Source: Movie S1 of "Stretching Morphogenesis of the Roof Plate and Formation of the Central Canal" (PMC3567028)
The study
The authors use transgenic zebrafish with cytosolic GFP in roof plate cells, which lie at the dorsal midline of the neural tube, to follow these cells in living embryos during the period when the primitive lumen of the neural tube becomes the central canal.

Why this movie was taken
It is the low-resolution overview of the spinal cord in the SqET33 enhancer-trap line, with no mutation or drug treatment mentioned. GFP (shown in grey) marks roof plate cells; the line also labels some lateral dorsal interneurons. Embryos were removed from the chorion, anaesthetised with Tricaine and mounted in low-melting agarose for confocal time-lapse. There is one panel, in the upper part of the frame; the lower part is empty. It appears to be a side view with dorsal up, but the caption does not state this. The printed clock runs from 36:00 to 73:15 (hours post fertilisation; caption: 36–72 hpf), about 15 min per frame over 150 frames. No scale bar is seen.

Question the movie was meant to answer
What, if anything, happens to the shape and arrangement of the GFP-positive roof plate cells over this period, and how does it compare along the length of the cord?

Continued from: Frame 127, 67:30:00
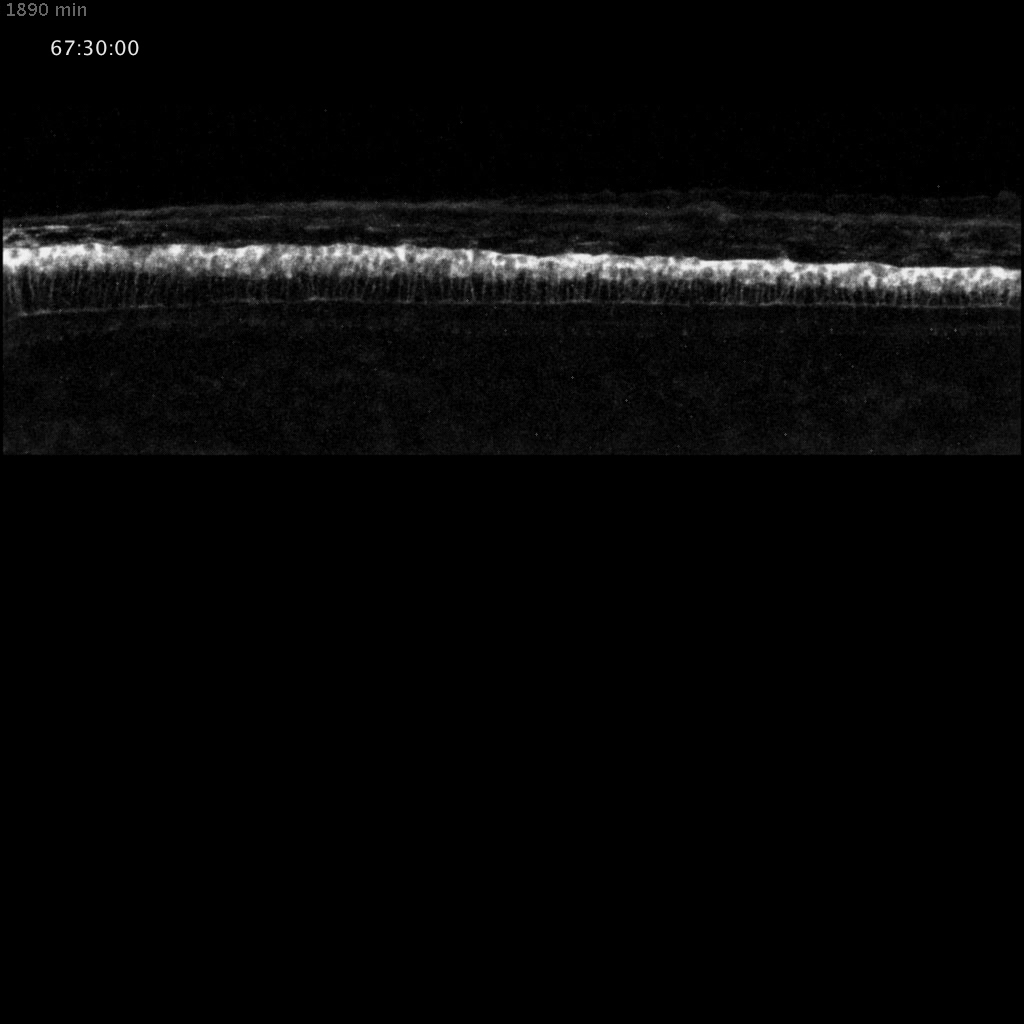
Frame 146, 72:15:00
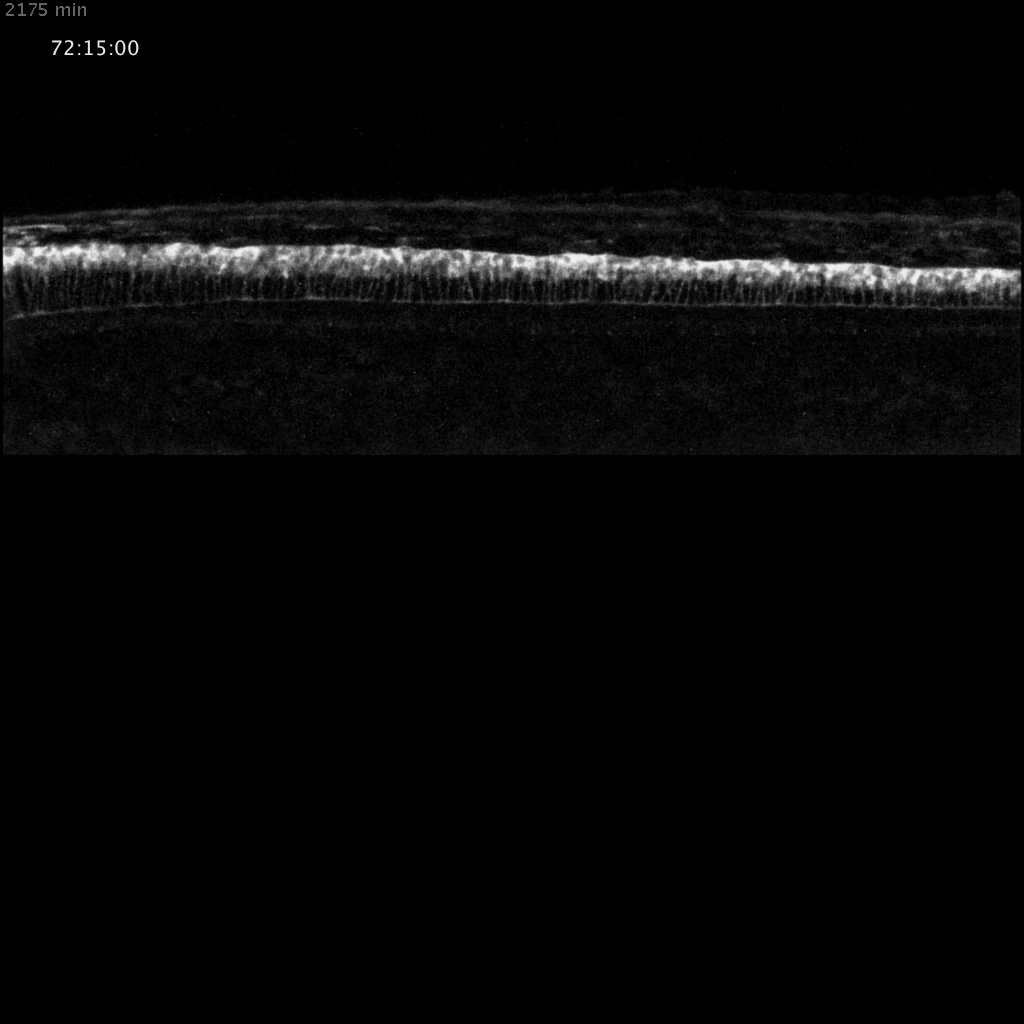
The roof plate has reached a near-steady architecture by 72:15, with its cells holding their stretched shape rather than lengthening further. The line of presumed end-feet and the cap's dorsal edge both stay at almost the same depth for nearly five hours, so the earlier slowing has become a plateau in this field. The same threads can be followed from cap to line, a few tilted in mid-cord, and the line remains unbroken. The epithelium therefore probably remains joined at its apical surface. If that surface roofs the central canal, ventral retreat of the lumen has paused or finished here, but the lumen is still unlabelled.

Within the cap, rounded cell bodies stay in place with only small changes in brightness, so the cells are not visibly migrating down their processes. Cap-to-line height remains greatest anteriorly, about 1.7 times that posteriorly. Because the posterior cells do not catch up, the gradient is not one of timing alone; the depth to which the lumen retreats may differ along the cord.

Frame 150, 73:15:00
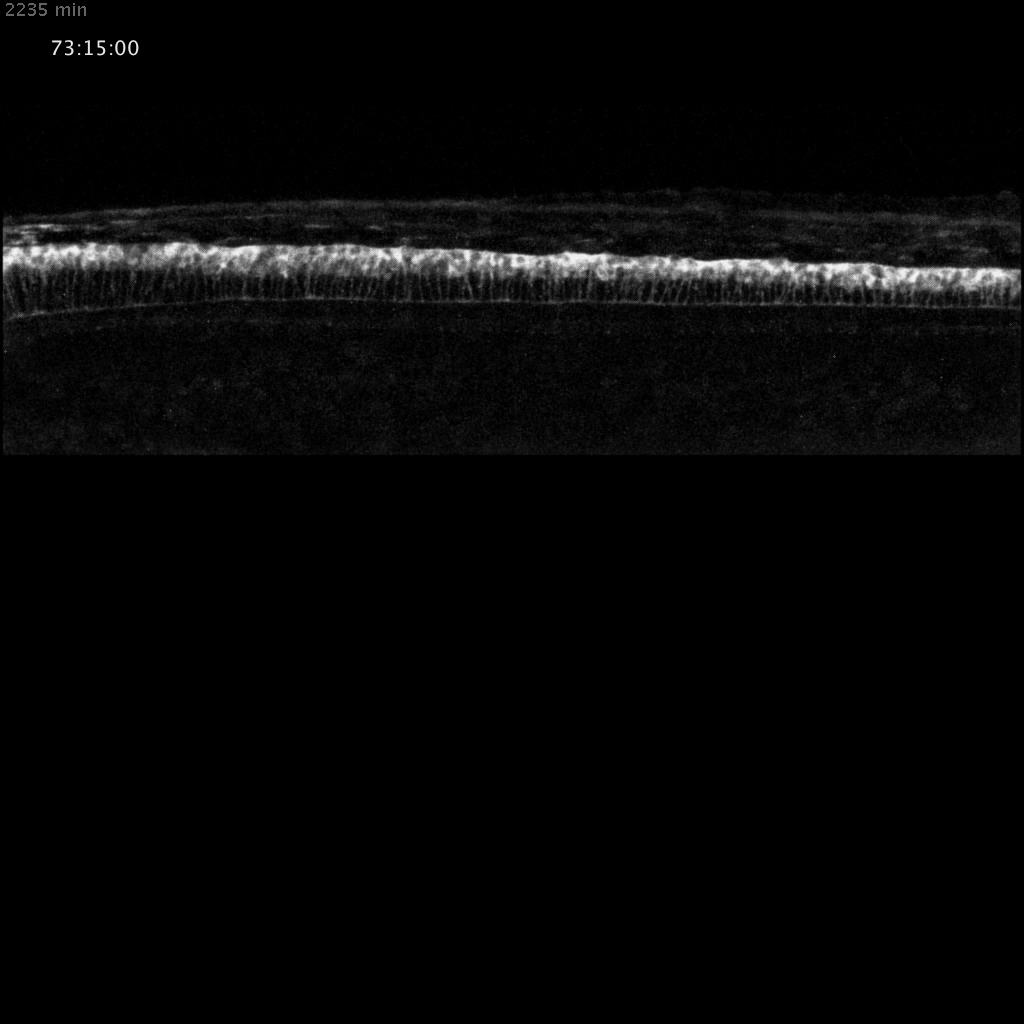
The roof plate holds its stretched form through this last hour, with no measurable lengthening. The cap's dorsal edge and the line of presumed end-feet keep their depths, and the same threads join them from frame to frame. Such stability suggests a settled radial epithelium whose cells keep their bodies at the dorsal midline and their joined apical ends on what is probably the roof of the central canal.

The anterior end of the cap dims by about 5% while the rest stays constant. Within it, one small patch about the size of a cell body, already dimmer than its neighbours, loses about another fifth of its signal, mostly after 72:45. A labelled cell may be shifting out of the imaged depth or losing GFP; nothing shows it dying or dividing.

Over the movie, a compact cap has become a palisade of long, thin cells, starting anteriorly and remaining tallest there. Showing that this stretching tracks lumen closure would require labelling the apical surface, and testing what drives it would require perturbation.

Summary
The roof plate changes from a compact dorsal cap into a palisade of long, thin radial cells whose bodies stay at the dorsal midline. From 36:00 to about 51:00 the cap does not lengthen; its underside becomes scalloped, and it sinks away from the skin while sliding lengthwise toward the probable anterior end. Over the movie this slide covers about 15% of the field, beneath skin that is nearly still over the posterior half, and has almost stopped by 67:30. A faint deeper row of dots sharpens from about 40:45, but keeps a fixed distance from the cap and probably does not mark the stretching cells' ends. From about 51:45 a thin line, probably joined apical end-feet, separates from the cap's underside, and fine parallel processes link the two. The line descends as they lengthen, then holds its depth to 73:15. Stretching starts first, and goes furthest, toward the probable anterior end.

The likely logic is that these epithelial cells keep their apical attachment as the lumen roof retreats ventrally, so each becomes a radial thread across the dorsal cord. Other work supports this: in zebrafish the roof plate extends from about 52 hpf while the ZO-1-outlined lumen contracts from dorsal to ventral by 72 hpf (PMC5717339), and in mouse, end-feet of the equivalent cells step down as neighbouring cells leave the lumen (PMC7108746). Here the lumen is unlabelled, and the movie cannot show whether cells push or are pulled.

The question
The movie answers the shape question clearly and the axial comparison well for one embryo. GFP-positive cells stretch ventrally as a coordinated sheet, without visible migration of their bodies down the processes: compare the compact cap at 36:00 with the palisade at 58:00 and the sharp threads at 67:30 and 73:15. Clear lengthening begins at about 52–53 h anteriorly, 55 h in mid-cord and 58 h posteriorly, and is nearly complete by about 63–67 h. Layer height roughly doubles at the anterior end, grows by about 40–50% in mid-cord and by a quarter or so posteriorly, leaving the anterior cells about 1.7 times as tall. Heights were nearly equal just before stretching, so the gradient arises from the stretching itself. Anterior identity is inferred. A link to central canal formation is plausible, but not demonstrated here.

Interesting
The end-foot line stays nearly continuous while it sinks, suggesting that neighbouring cells are mechanically joined and descend together. In the study's higher-magnification movie (47–65 hpf), the roof plate layer likewise has a smooth ventral edge that descends as threads stretch between dark compartments. I am fairly confident of the shared movement, less so of junctions. Imaging ZO-1 or N-cadherin with GFP, and laser-cutting short stretches of the line or single processes, would test coupling and tension.

The deeper dotted row, with faint streaks above it, sinks only as the cap sinks, coexists with the line, and fades posteriorly by 67:30 while persisting faintly anteriorly. In the higher-magnification movie no such streaks cross below the layer, but labelled neurons there extend lengthwise neurites, so interneuron processes beside the midline are a candidate. Mosaic membrane labelling with axonal and apical markers could settle it.

The space between skin and roof plate widens greatly from 36:00 to 73:15, as the cap sinks and flattened, weakly labelled profiles appear there, especially anteriorly. Mesenchyme, muscle or early meningeal cells may be filling it. The widening and the lengthwise slide under the skin are clear, their causes a guess; lineage reporters combined with a skin marker would identify the cells.

